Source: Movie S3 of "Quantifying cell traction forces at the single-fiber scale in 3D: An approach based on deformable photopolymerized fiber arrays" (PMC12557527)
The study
The authors use two-photon polymerization to print suspended hydrogel fibers in stacked layers, held by cell-repellent structural parts (walls and carpet). Fibers are coated with fluorescent fibronectin so that cells can adhere. Laser exposure time during printing is varied, and the authors study how cells interact with the resulting fibers.

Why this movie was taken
It shows many human umbilical vein endothelial cells (HUVECs) expressing Lifeact-GFP (labels actin) on a large two-layer scaffold, fibers 200 µm long, the two layers printed orthogonally. These are low-exposure fibers; a companion movie shows high-exposure ones. No drug treatment is mentioned. Single panel, spinning-disk microscopy, apparently a projection. Red: fibers. Cell colour codes height, not a second marker: purple is the lower plane, blue (cyan in the frames) the upper plane. The printed clock runs 00:00 to 08:00 (8 h; 161 frames, so about 3 min apart if evenly spaced). Scale bar 20 µm.

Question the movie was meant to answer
How do the cells behave on this grid over time, and does the shape or position of the low-exposure fibers change or stay the same?

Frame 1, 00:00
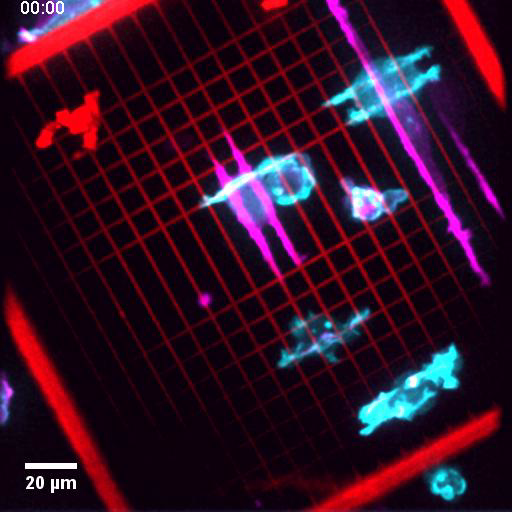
HUVECs are gripping a suspended mesh whose only adhesive surfaces are thin, fibronectin-coated fibers; the surrounding walls and carpet repel them. In general, integrins bind the fibronectin and couple it to actin, whose polymerization pushes protrusions along a fiber while myosin II contraction pulls back on it. Lifeact-GFP reports the actin but not the force, so any force must be inferred from fiber bending. Low-exposure fibers are probably softer, and the movie tests whether they hold their shape and position as cells crawl and contract over 8 h.

The cells are already attached, at different stages of spreading. In the lower layer, one cell has stretched well over 100 µm along a fiber, and another straddles two neighboring fibers, with actin-rich arms along each and a fainter body slung between them. Upper-layer cells elongate along the orthogonal fibers, so each cell takes its axis from the layer it holds, which is contact guidance. Beside the straddling cell, a rounded cell with a ring of cortical actin and a small, lobed cell have spread little; they may be newly attached, rounding up or unhealthy. The visible fibers look nearly straight, so large deformation is not evident yet, though bright actin hides the fibers beneath some cells and no cell-free reference is shown.

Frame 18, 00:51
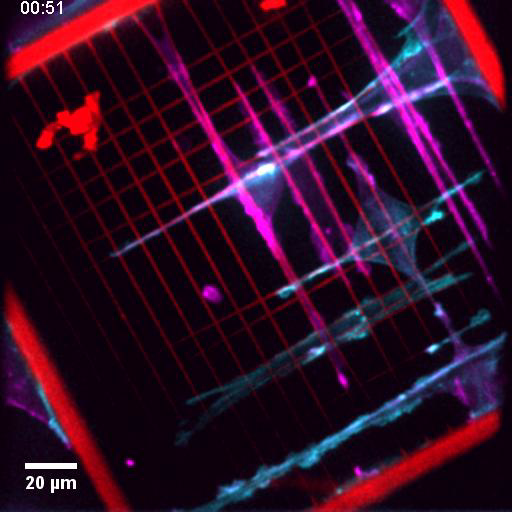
The HUVECs have switched from attaching to spreading and pulling, and low-exposure fibers now appear to yield. The straddling cell more than doubled its length along its two lower-layer fibers. Its arms then drew together by 00:33 and later merged into a thick actin-rich bundle that forks near the wall. Actomyosin tension across the cell body has probably pulled the two fibers together, though actin partly hides them. The upper-layer pairs also converge, most clearly from 00:33, while many cell-free fibers stay straight, which points to local loading rather than whole-scaffold drift.

The lobed and rounded cells were late spreaders, so my suggestion that they might be unhealthy is weakened. The lobed cell gripped both layers by 00:18 and became a four-armed kite, its concave edges suggesting tension between anchors. The rounded cell moved toward the lower plane, then extended rapidly along neighboring fibers between 00:33 and 00:42.

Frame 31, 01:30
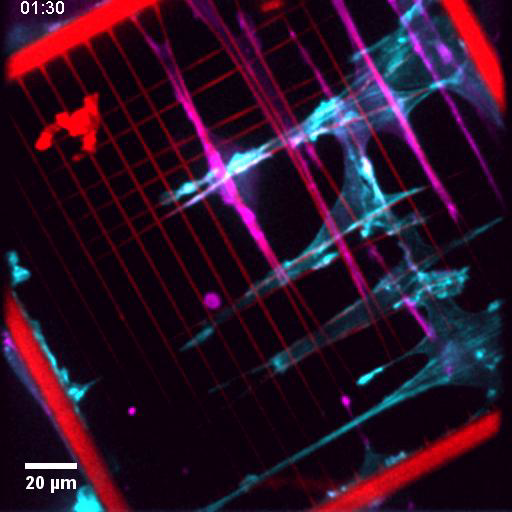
The HUVECs are now trading grip, dropping old anchors while extending along other fibers, and the low-exposure fibers follow the load. The straddling cell lost about 40 µm of its tail by 00:57, faster than protrusions usually grow, so adhesion release and elastic, myosin-driven recoil are likely. Just past its new end, the two fibers spread apart again, suggesting the bending is at least partly elastic. At the neighboring cell, dimmer actin exposes several lower-layer fibers converging to a pinch, stronger evidence that the fibers themselves are drawn together.

The kite cell gave up its four-armed shape: it lengthened along an upper-layer fiber and, from about 01:12, met the long cell above it. By 01:24 lobed, actin-rich ruffles had built up around that contact and along its flank, toward the cells below. Cell–cell junctions, probably through VE-cadherin, could begin linking these cells into a network, but overlap in projection cannot be excluded. Meanwhile the long cell's thin tip retracts as ruffles advance along an adjacent fiber.

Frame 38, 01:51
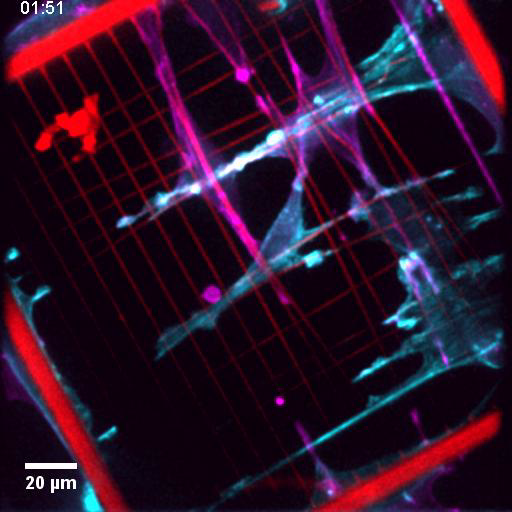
Cells are now giving up spans that tension has stretched, then regripping nearby fibers. The sheet bridging two upper-layer cells opened a hole by 01:33, which widened at 01:36; by 01:45 only a thin strand crossed on one side and a taut triangular flap remained on the other. Contractile thinning of a poorly supported lamella, or the pulling apart of a cell–cell contact, could explain this; actin alone cannot distinguish them. At 01:51 the flap's apex meets a lower-plane strand, perhaps a new contact.

Two long extensions, one per layer, each retracted roughly 50 µm by 01:42, again suggesting adhesion release with myosin-driven recoil. The fibers they left look nearly straight, supporting elastic recovery. Meanwhile, paired arms of the upper cell merged into one bundle, whose beaded, actin-rich tip advanced about 15 µm after 01:45. Fiber segments beneath the spread cells look kinked, so deformation persists where cells still pull.

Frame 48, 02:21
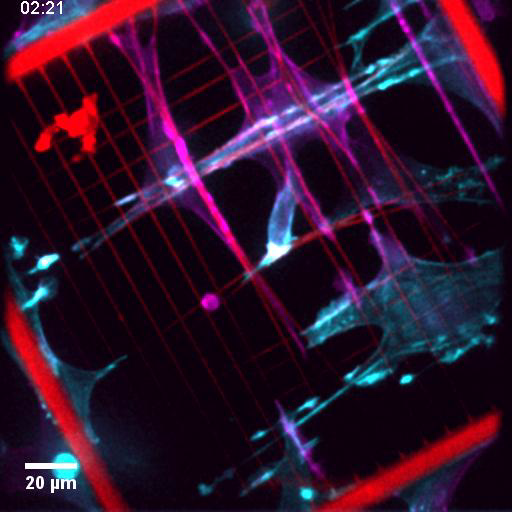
The HUVECs keep pulling across layers, and contact between them now carries sustained load. The flap cell's apex stays joined to the lower-plane strand for 30 min, supporting the proposed new contact, though actin cannot show whether it is a junction. Its apex first stretched into a tether while its base held a long stretch of upper-layer fiber. Between 02:06 and 02:12 the base shortened abruptly, and by 02:21 the cell was a compact column ending in an actin-rich foot. Loss of fiber adhesion followed by myosin-driven contraction is likely. The fibers leading to that foot curve and converge, so they remain loaded.

The broad neighbor exchanged its ragged arms for a smooth-edged lamella, then advanced along upper-layer fibers. Its long taut lower extension broke into actin-rich beads between 02:15 and 02:21, suggesting release and retraction with remnants left on the fibers. Meanwhile, the upper cell's dense actin bundle split into parallel tracks, exposing closely drawn fibers beneath.

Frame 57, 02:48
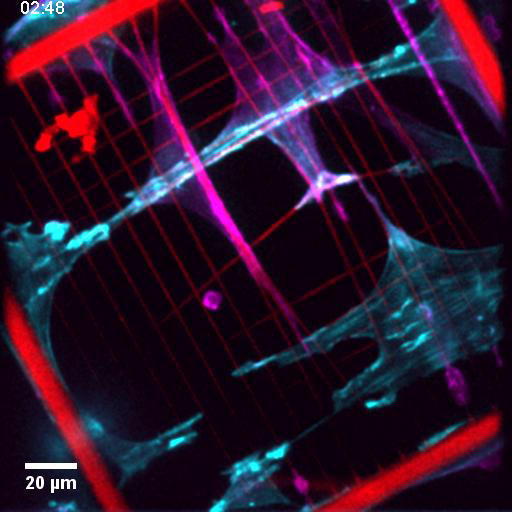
The column cell is hauling on the upper-layer fiber it holds, giving the clearest sign yet that low-exposure fibers yield. Its foot ruffled at 02:24, then extended arms along that fiber. Mostly after 02:36 the fiber was drawn about 15 µm toward the large upper cell, so by 02:48 it runs nearly straight to either side of a sharp kink. The likely cause is actomyosin contraction through the column, which shortened and widened into that cell's outline; Lifeact cannot say whether the two cells adhere or overlap. A neighboring fiber now lies straight and separate from the foot, probably released and recoiled.

The broad neighbor lost its beaded link to the upper cell by 02:30, then pushed a lower-layer arm that overlapped the column's foot by 02:36; by 02:48 this arm had thinned to a tether still reaching toward the loaded fiber, probably stretched as the foot was pulled away. It also advanced an arm about 30 µm along another upper-layer fiber. Meanwhile the upper cell's bundle and the wall-side cell's ruffling lamella grew toward each other along shared fibers and met between 02:42 and 02:48, perhaps starting a new cell–cell contact.

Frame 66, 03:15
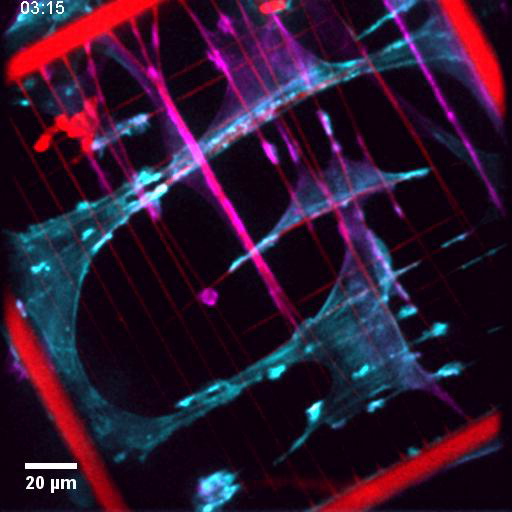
The column cell has let go of the upper cell's bundle, and its fiber has sprung back, the clearest pairing yet of lost cell tension with elastic recovery. Its foot spread along the upper-layer fiber while the column widened and dimmed, and the fiber was still pulled hard toward the bundle at 03:06. By 03:09 most of the column's sheet had come away, and the fiber jumped back about 6–7 µm in that same step; by 03:12 only actin-rich remnants on lower-layer fibers marked the gap, and by 03:15 the return had reached 8–9 µm, leaving a shallow bow under the now triangular cell. Loss of adhesion probably released the stored tension, though tearing of a shared sheet is also possible.

The broad neighbor lost its tether by 02:54, then extended along lower-layer fibers and reached the column cell around 03:06. Its opposite side retracted, leaving thin actin strands, so it is repolarizing. Its long arm met the wall-side cell's advancing arm, and smooth concave edges now border a large opening, suggesting tension spread through a cell chain. Whether junctions link them remains unknown.

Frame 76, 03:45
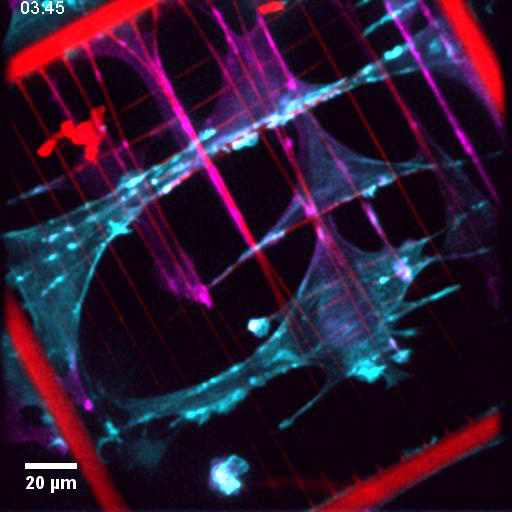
The column cell has regained its hold toward the upper cell's bundle, so its earlier release was temporary. A narrow extension along a lower-layer fiber spans the gap by about 03:30, then broadens into a concave-edged sheet. The upper-layer fiber keeps its shallow bow without kinking sharply again, so the new link probably carries less pull, or shares it across more anchors.

Below it, the broad neighbor narrows where it meets the column cell, and several lower-layer fibers now converge at that neck, probably drawn together by actomyosin tension. Its free side ruffles strongly from about 03:30 and advances finger-like protrusions along upper-layer fibers; its lower-layer tail disappears between 03:39 and 03:45.

The long lower-layer cell's tip retracts about 30 µm, exposing fibers that fan apart beyond its new end, again consistent with elastic opening. Meanwhile, paired lower-layer arms beneath the bundle advance about 35 µm, meeting the column cell's arm in projection at 03:45; actual contact is unproven.

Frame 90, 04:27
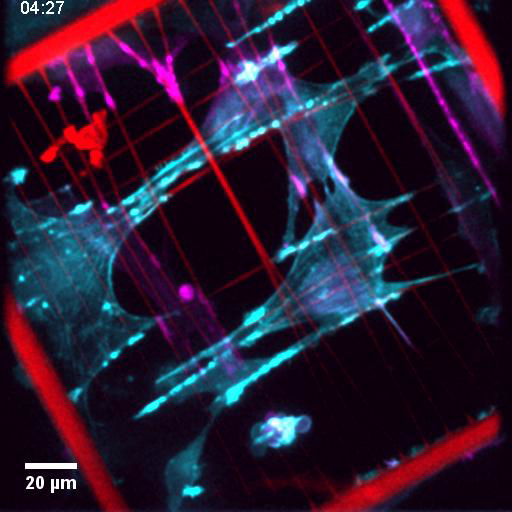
The fibers now show two responses to unloading. The column cell lost the arm on its far side by about 03:57, breaking into actin knots, and its body narrowed to a strip; its other arm still reached the upper-layer fiber beyond 04:09 and shrank to a thin cord by 04:27. Over 03:51–04:03 the upper-layer fiber it had bowed came back roughly 9 µm and became nearly straight, which fits elastic recoil. The long lower-layer cell retracted about 65 µm to a stump near the wall, steadily from 03:45 and fastest between 04:03 and 04:06, when it lost about 17 µm. Yet the fibers it left stay pressed together as one thick strand for 20 min, fanning out only beyond a pinch. My elastic reading was therefore too general: fibers drawn into contact probably stick to each other, although the stump may still hold one end.

The broad neighbor's link to the wall-side cell parted early. Its free side exchanged fingers for a straight, actin-rich edge along an upper-layer fiber, while its opposite side spread to meet the column cell, where small holes separate them. The paired lower-layer arms advanced nearly 30 µm to meet its wall-side arms in projection. A nearby rounded cell blebs without spreading, probably weakly attached or dying.

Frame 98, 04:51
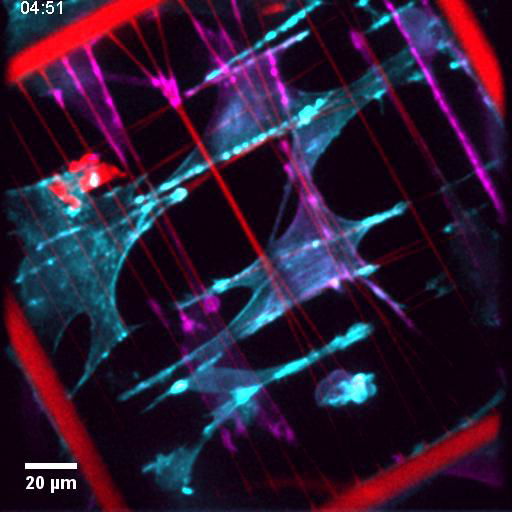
The broad neighbor is giving up lateral grip and concentrating its tension along fewer fibers. The actin-rich edge on its free side first bent toward the cell's corner, then parted between 04:48 and 04:51 and straightened as a blunt arm of the cell below. Part of the edge I assigned to the broad neighbor therefore probably belonged to that cell. The arm shifted back about 8 µm, which fits elastic recoil of the fiber beneath it, though actin hides that fiber. The compacted body shows parallel actin bundles, probably contractile stress fibers, while an upper-layer arm advanced roughly 45 µm.

The lower-layer cell with paired arms migrated away from the upper bundle: its tail retracted after 04:39, leaving rounded actin knots, as its front advanced some 30 µm. The wall-side cell reached a fluorescent clump, probably fibronectin-coated debris, and drew it about 15 µm inward. The thick strand of joined fibers persists, but an actin knot still grips its pinch, so sticking remains unproven.

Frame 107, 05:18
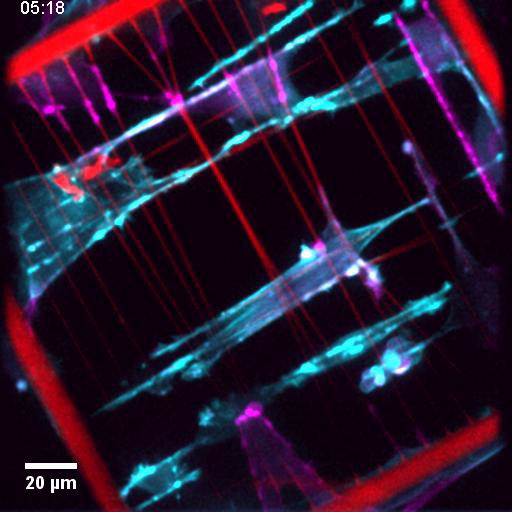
The long-lived tension link between the column cell and the broad neighbor has failed, and both cells fold back onto the upper-layer fibers. The column cell's flap drew out steadily: its tip was still joined to the neighbor's tapering apex at 05:06–05:12 and by 05:15 the link was only a thin thread reaching the neighbor's body, whose apex had already begun to collapse into a bright knob. By 05:18 the thread was gone and the flap had collapsed into a narrow actin-rich band, leaving actin knobs on the neighbor. Slow thinning followed by two-sided shortening within 3 min fits adhesion or contact loss with myosin-driven recoil. One lower-layer strand exposed between them looks thicker than its neighbors, so fibers drawn together there may remain stuck, like the older joined strand, whose pinch still carries actin.

The broad neighbor's bundles now run along the upper-layer fibers. The wall-side cell dropped its lower legs by about 05:00, while actin-rich arms from it and the upper cell became continuous in projection past the clump. The paired-arm cell's tail withdrew about 45 µm. Below, one elongated cell advanced roughly 35 µm as the lower-left body rounded, then respread. The blebbing cell still has not spread.

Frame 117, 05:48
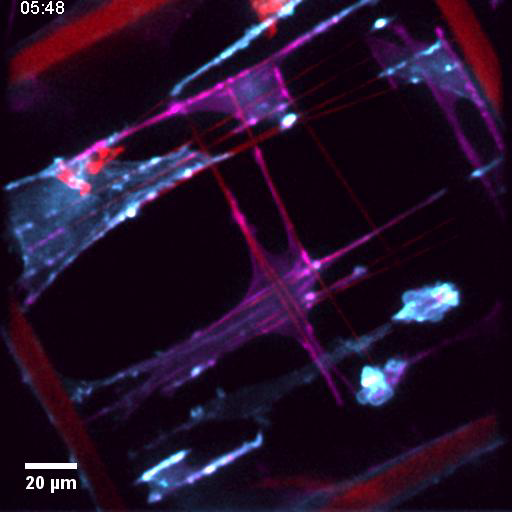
The HUVECs are trading a long chain of tension for new grip across both layers. The actin band linking the wall-side cell to the cells opposite first recoiled toward its two ends, and by 05:39 the right-hand sheet had parted too. Upper-layer fibers bared between them still converge; they may be stuck together, but cells hold both ends.

The broad neighbor dropped its lower-plane foot by 05:27, becoming a spindle on upper-layer fibers. Even as it did so it was regripping the lower layer: one thin actin-rich process grew along a lower-layer strand from about 05:24, and from 05:30 clubbed tips pushed both ways along the thick strand, one advancing over 20 µm between 05:33 and 05:39, probably by actin polymerization. By 05:48 it is a concave-edged cross, suggesting tension among four arms.

The elongated cell below collapsed into a lobed mass by 05:24, and the two-legged lower-layer cell withdrew toward its wall, leaving an actin knob; adhesion loss with contraction is likely. The blebbing cell keeps changing shape, so it is probably still alive.

At 05:48 an apparent focus shift recodes height and dims fibers, so neither change is biological.

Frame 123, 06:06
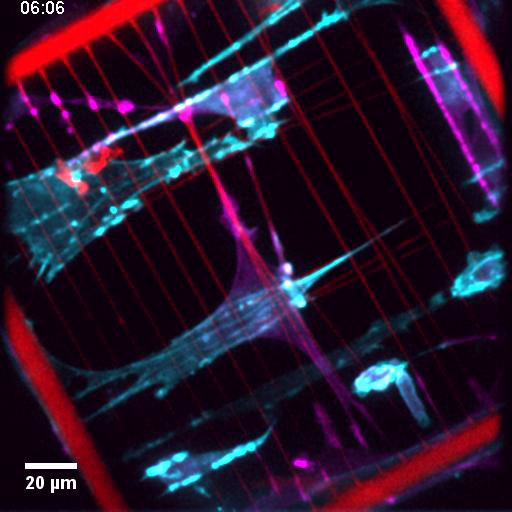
The broad neighbor is abandoning its four-armed grip and committing to lower-layer fibers toward the near wall. Its foot there split into separate actin tips and advanced about 15–20 µm. Meanwhile its shorter upper-layer arm retracted by about 05:57, the longer one shrank nearly 20 µm, and its second lower-layer arm thinned toward a thread without yet breaking, while actin piled into knobs at its base; adhesion release with contraction is likely.

With focus restored, many cell-free lower-layer fibers remain straight and regularly spaced. The thick strand still fans out beyond its pinch, but actin at both ends leaves sticking unproven.

The wall-side cell's beaded tips advanced roughly 20 µm, closing in projection the gap that opened by 05:39. One rounded cell moved about 20 µm along upper-layer fibers, trailing a faint actin strip. The other produced a blunt, faint-cored cylinder about 20 µm long between 06:03 and 06:06, fast enough to suggest pressure-driven, bleb-like extension rather than polymerization alone.

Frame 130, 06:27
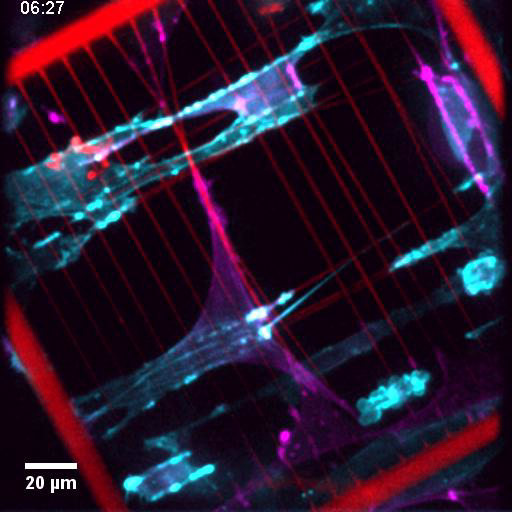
The broad neighbor is consolidating its foothold near the wall while hauling in its free side. Its foot tips fill in from about 06:18 and join a faint lower-plane sheet in projection; the foot may have spread there, or met another cell. Its second lower-layer arm, drawn into a fine thread, is gone by 06:21. Its actin knobs slide nearly 20 µm along the upper-layer fibers toward its own body, rather than toward the foot, and the point where those fibers converge travels with them. The thick lower-layer strand swings the same way by about 7 µm, so the cell probably pulls on both layers through actomyosin contraction of its body. The strand stays joined although its pinch has lost its lower-plane actin knob, modestly favoring sticking, but the upper cell still crosses there.

The blebbing cell's cylinder rounded within 3 min and was resorbed by 06:18, supporting a pressure-driven bleb; the cell then elongated, still covered in blebs. A new upper-layer arm advanced about 35 µm from the far wall. The two-railed lower-layer cell shortened about 15 µm, its faint body bulging past one rail by 06:27, perhaps from partial release.

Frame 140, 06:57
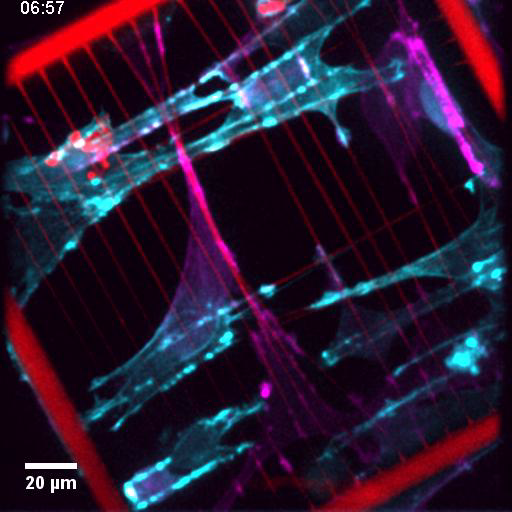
The broad neighbor has reversed its commitment to the near wall, a correction to my earlier reading. Its thin upper-layer tether is gone by 06:42 and its direct arm to the foot is lost over the same period. The body then draws back about 15 µm along upper-layer fibers, while its sheet still grips the thick lower-layer strand. This fits adhesion release with myosin-driven contraction. The actin-rich foot persists on fibers that fan out below the strand, so it may belong to another cell or remain linked along it. The strand stays bowed toward the sheet, consistent with sustained tension.

The opposing upper-layer arm advances about 30 µm and nearly meets the neighbor's tongue at 06:51, before the tongue withdraws, leaving an actin bead. The two-railed cell's rails close into one band by 06:33, probably pulling its fibers together, and it then spreads a thin lamella sideways. The upper cell extends about 30 µm and drops a foot along a lower-layer fiber. The blebbing cell moves roughly 30 µm without flattening, so it still seems weakly anchored.

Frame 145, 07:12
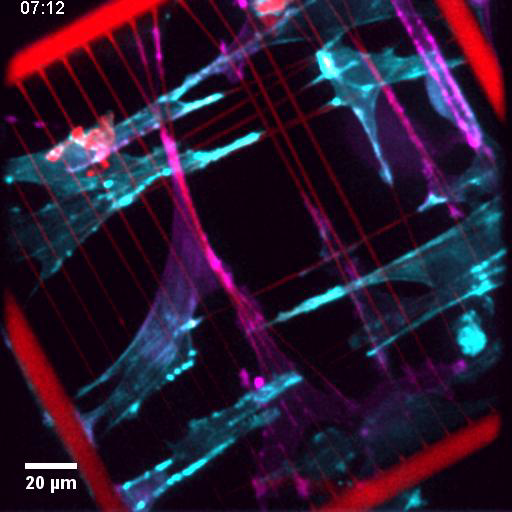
The long chain joining the wall-side and upper cells has failed again, and the upper cell is gathering itself at one end. The link narrowed to a beaded strand by 07:06. It then parted, and the upper cell's edge drew back about 30 µm by 07:12, leaving blunt, actin-rich arms on the wall-side cell. This slow thinning followed by fast shortening fits adhesion or junction loss with actomyosin recoil. The bared upper-layer fibers separate into several lines, and the lower one has lost its bow. Lower-layer fibers crossing the gap appear shifted and crowded, suggesting load passes between layers.

The broad neighbor withdrew another 10–15 µm toward its wall, bowing the thick strand about 5 µm further, so its sheet still pulls. The opposing upper-layer arm advanced almost 20 µm into the vacated space. The two-railed cell's merged band reopened into parallel rails, so fibers there, if drawn together, probably did not stick permanently. The cell stretched along two upper-layer fibers beside the broad neighbor's wall respread nearly 20 µm; the blebbing cell rounded again.

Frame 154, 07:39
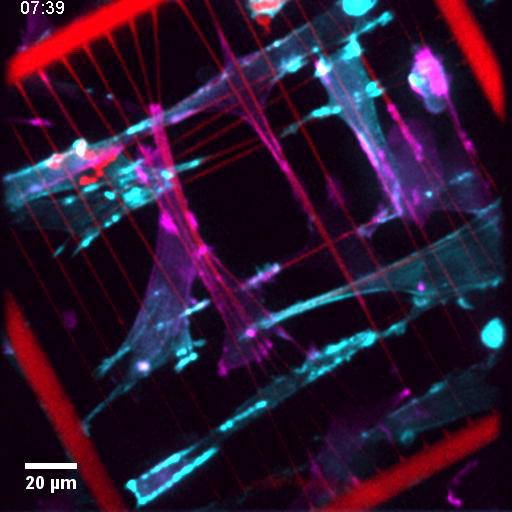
The HUVECs are bundling another set of low-exposure fibers while letting an older bundle open. At 07:12 several lower-layer fibers crossed the bare gap separately; then lower-plane actin extended along them from both ends of the gap, from the wall-side cell's chain and from a cell opposite, became continuous by about 07:24, and by 07:24–07:30 the fibers had drawn into a thick strand under a concave-edged web. Adhesion plus actomyosin contraction probably pulled them together. By 07:39 the strand stays joined beyond most visible actin, favoring sticking. The older strand's lower fan now opens about 25 µm nearer its pinch as the actin-rich foot withdraws roughly 45 µm from the wall, so any sticking there is probably reversible.

The wall-side cell's lower arm retracted about 20 µm, leaving actin knots. The upper cell dropped an upper-layer arm and became a column along the lower-layer fibers, switching its guidance axis. The two-railed cell collapsed into a rounded mass between 07:30 and 07:36, probably through adhesion loss and contraction. The cell on two upper-layer fibers beside the broad neighbor's wall advanced its front about 30 µm while its rear rails stayed put.

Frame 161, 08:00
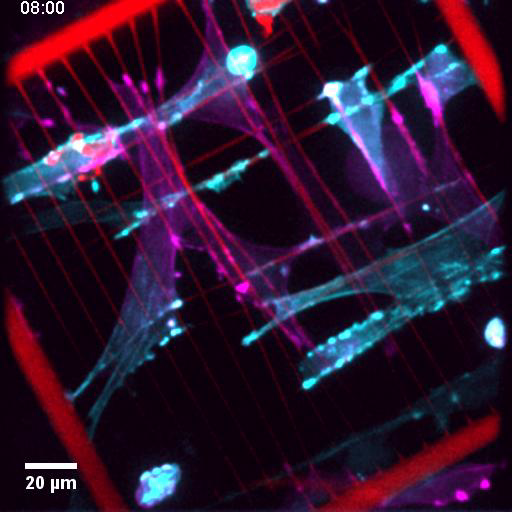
The HUVECs end the movie still trading grip for tension, and both thick fiber strands loosen as their cells rearrange. The newer strand separates into distinct lines from about 07:48, although lower-plane actin still stretches along it, so my case for sticking there was too strong: any adhesion between fibers is reversible. The older strand also opens along its length, while actin-rich tips push about 10 µm into its upper fan.

The wall-side cell's far arm recoiled between 07:54 and 07:57, carrying a rounded body about 30 µm, probably through adhesion release and myosin contraction. A spiky upper-layer tongue advanced about 25 µm. The long lower chain parted between 07:48 and 07:54; one end collapsed into a lobed mass, so it may have been two cells. By contrast, the rounded mass beside the column cell respread across both layers, showing that rounding was not death.

Over 8 h, low-exposure fibers thus bend, bundle and often recover, rather than holding position.

